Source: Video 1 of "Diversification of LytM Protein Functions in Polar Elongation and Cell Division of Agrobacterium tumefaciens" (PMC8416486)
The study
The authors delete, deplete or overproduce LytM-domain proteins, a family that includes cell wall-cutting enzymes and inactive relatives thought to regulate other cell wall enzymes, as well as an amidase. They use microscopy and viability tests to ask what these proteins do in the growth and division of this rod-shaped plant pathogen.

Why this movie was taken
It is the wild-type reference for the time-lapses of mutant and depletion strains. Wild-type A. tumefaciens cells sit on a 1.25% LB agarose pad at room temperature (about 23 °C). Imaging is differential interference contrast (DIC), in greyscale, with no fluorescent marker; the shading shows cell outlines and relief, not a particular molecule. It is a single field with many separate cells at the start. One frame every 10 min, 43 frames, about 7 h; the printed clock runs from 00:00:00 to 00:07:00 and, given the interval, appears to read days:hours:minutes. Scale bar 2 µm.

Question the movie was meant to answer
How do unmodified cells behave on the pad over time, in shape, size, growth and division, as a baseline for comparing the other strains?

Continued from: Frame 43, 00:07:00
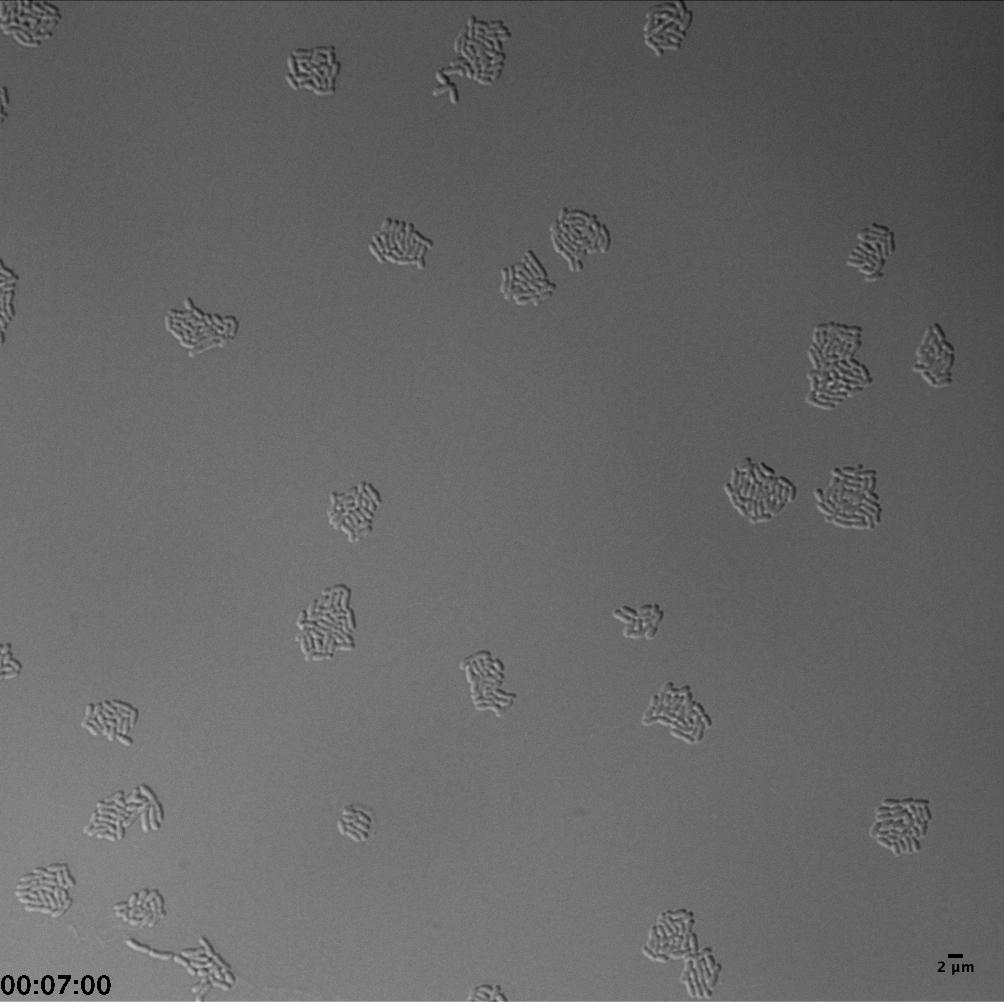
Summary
*A. tumefaciens* grows by inserting peptidoglycan in restricted zones. From other work, these are mainly the new pole, then midcell for septation [PMC8546619], where hydrolases cut the shared wall so daughters can part. Unsynchronised founders lengthened without obvious widening by 00:30. Most had divided by 01:30, and siblings slid alongside each other, forming parallel rods by 02:30. Second-round septa gave way one cell at a time, mainly 02:30-04:00, usually by hinging at midcell and then packing together. A third round from about 04:00 to 05:00 scrambled this order. By 05:30 colonies were tight, apparently single-layered packs, and several neighbours had merged. Two long, curved outer rods were then lost, probably by lysis: one at 05:40-05:50, leaving a faint ghost, and one at 06:20-06:30. Expansion slowed towards 07:00, possibly through crowding or depletion, although filling of gaps hides some growth. Division times varied throughout, and a few lineages stayed small. Near the debris, a pair of daughters shifted about 3 µm and a small cell arrived from outside, so not all cells were fixed in place.

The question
The movie answers the question clearly for shape, growth and division, and partly for size and timing. Wild-type cells remain rods of roughly constant width, elongate from about 2 to 3-5 µm, constrict near midcell, separate and repeat. No swelling is visible, and probable lysis is limited to two rods. One late lineage has angled arms that resemble branches, but DIC cannot show whether they are separate cells. Frames 00:00 and 02:30 show elongation and paired daughters, 03:50 shows repeated division, and 05:30 and 07:00 show rod-shaped cells persisting in colonies. Outlined colony area doubles in roughly two hours until 05:30, then gains only about 10% in the last 40 min. Crowding prevents exact late counts and lengths. DIC cannot locate wall synthesis, prove complete separation or test viability, and this movie alone says nothing direct about LytM proteins.

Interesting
First, siblings slide into parallel pairs while their outer ends barely move (00:30-02:30). Growth from facing new poles could do this; I am moderately confident, because capillary pull or adhesion could contribute. Pulse-labelling with fluorescent D-amino acids during time-lapse, on wetter and drier pads, would separate these.

Second, slow lineages may stay slow. The lone rod near the top reached about 5 µm before dividing and left only a few cells by 07:00. The pair slow to separate at the start had few, long descendants at 05:30. The low-centre founder also left a small colony, partly because it lost a cell. The differences are clear, but inheritance is a guess. Tracking many lineages with FtsZ and chromosome markers would test it.

Third, both lost rods were unusually long, about 5 µm or more, lay at a colony edge and had not visibly separated for two and a half to three hours. Septal cutting that fails or goes too far could burst such cells even in wild type. Confidence is low, with only two cases and no view of the wall. A membrane-impermeant DNA dye plus a labelled septal protein, over many colonies, would show whether delayed separation predicts lysis.

